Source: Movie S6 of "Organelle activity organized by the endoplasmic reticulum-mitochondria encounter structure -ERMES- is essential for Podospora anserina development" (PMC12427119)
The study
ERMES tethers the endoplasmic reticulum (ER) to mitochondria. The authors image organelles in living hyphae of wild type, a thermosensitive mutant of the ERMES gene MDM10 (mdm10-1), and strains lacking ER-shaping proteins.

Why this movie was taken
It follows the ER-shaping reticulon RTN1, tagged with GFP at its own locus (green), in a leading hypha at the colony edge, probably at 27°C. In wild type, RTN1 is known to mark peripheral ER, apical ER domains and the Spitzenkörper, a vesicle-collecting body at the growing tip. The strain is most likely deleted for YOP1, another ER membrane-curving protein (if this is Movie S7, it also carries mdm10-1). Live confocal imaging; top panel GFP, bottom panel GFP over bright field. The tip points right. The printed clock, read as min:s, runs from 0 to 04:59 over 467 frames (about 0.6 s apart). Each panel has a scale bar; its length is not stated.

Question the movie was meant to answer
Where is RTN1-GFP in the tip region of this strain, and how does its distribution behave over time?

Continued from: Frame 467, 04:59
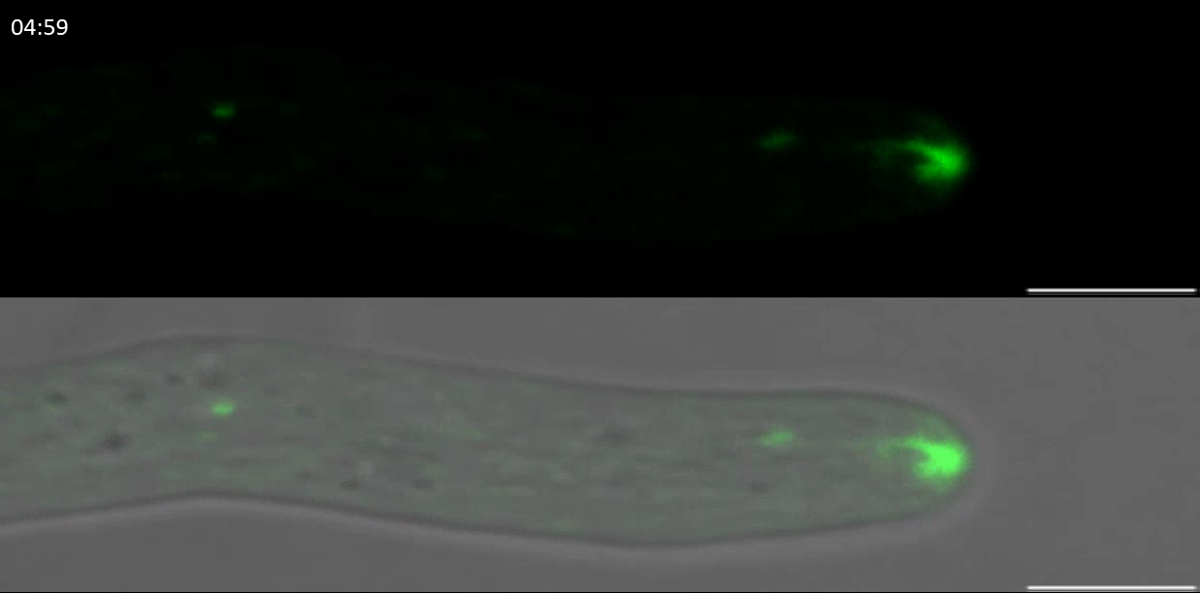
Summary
Secretory vesicles supply new membrane and wall at the tip of a Podospora hypha, where the Spitzenkörper is known to collect them. The tip advanced by about 2.8 scale bars in view, at a nearly constant pace. The older flanks and the surrounding medium slid rearward together from the start, by about one bar in all, so true elongation was close to 3.9 bars in five minutes. Were the bars 5 µm, that would be about 3.9 µm per minute, near the 4.2 measured in wild type; losing YOP1 alone does not significantly slow hyphae [PMC8546617]. The fast rearward runs of RTN1 bodies are far larger than this slide, but slow ones are less secure.

RTN1 stayed concentrated at the apex while its membrane changed shape within seconds: a forked wedge at 0000, a compact head at 01:33, a head with a tail at 02:53, a long strand at 04:03 and a cleft crescent by 04:59. Lagging RTN1 membrane gathered into rods near 01:33, 03:35 and 04:59. This fits flexible membrane, probably apical ER, stretched behind a Spitzenkörper-associated front. Farther back, RTN1 bodies shuttled both ways, probably by motors, but some steps were shared: two bodies retreated at 01:30–01:33 and crept back in parallel to 01:42, as if elastically linked.

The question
The movie answers where RTN1-GFP is: one intense apical pool at every stage, with variable tails or rods behind it and a few mobile bodies farther back. Roughly 60–80% of the GFP within 2.4 bars of the tip lies in the last half bar, depending on background correction. Peripheral ER is faint, partly because the display is scaled to, and often clipped at, the tip. The pool persists but is continually remodelled.

Wild-type RTN1 is known to mark peripheral ER, dynamic apical ER patches and a discrete punctum in the Spitzenkörper core, and deleting YOP1 makes the apical patches of a luminal ER marker virtually undetectable [PMC8546617]. Two companion movies, by their order probably wild type and mdm10-1, show broad RTN1 patches and a visible network, with only about a fifth of the signal at the tip. A third, probably mdm10-1 without YOP1, also has an enlarged, crescent-forming apical pool with small bodies behind it. Loss of YOP1 is thus the likeliest cause of the pattern here, and RTN1 does not need YOP1 to stay apical. The genotypes are inferred, display settings may differ, and GFP alone cannot separate Spitzenkörper from apical ER.

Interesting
1. Apical RTN1 membrane lags and condenses into rods (01:27–01:33, 03:29–03:35, 04:52–04:59). ER may retract when tension from the advancing tip drops. Condensation is moderately certain; tension is a guess. Fast volumetric imaging with a luminal ER marker would test continuity, and laser cutting of the tail would test recoil.

2. The apical pool repeatedly opens around an unlabelled core (04:11, 04:29–04:52), narrowing to a cleft by 04:59. In wild type the arrangement is the reverse: RTN1 is a spot inside a ring of Spitzenkörper dye [PMC8546617]. Here RTN1 membrane may wrap vesicles or an organelle, or a folded sheet may simply rotate. The hollow is fairly certain; its content is unknown. FM4-64 or a tagged vesicle marker, imaged in 3D, would identify it.

3. RTN1 bodies and dark granules make fast runs in opposing directions, notably at 04:07–04:15. Separate motors probably act, and I am fairly confident that uniform flow cannot explain it. Tracking with microtubule or actin inhibitors, or in dynein and kinesin mutants, would test this.

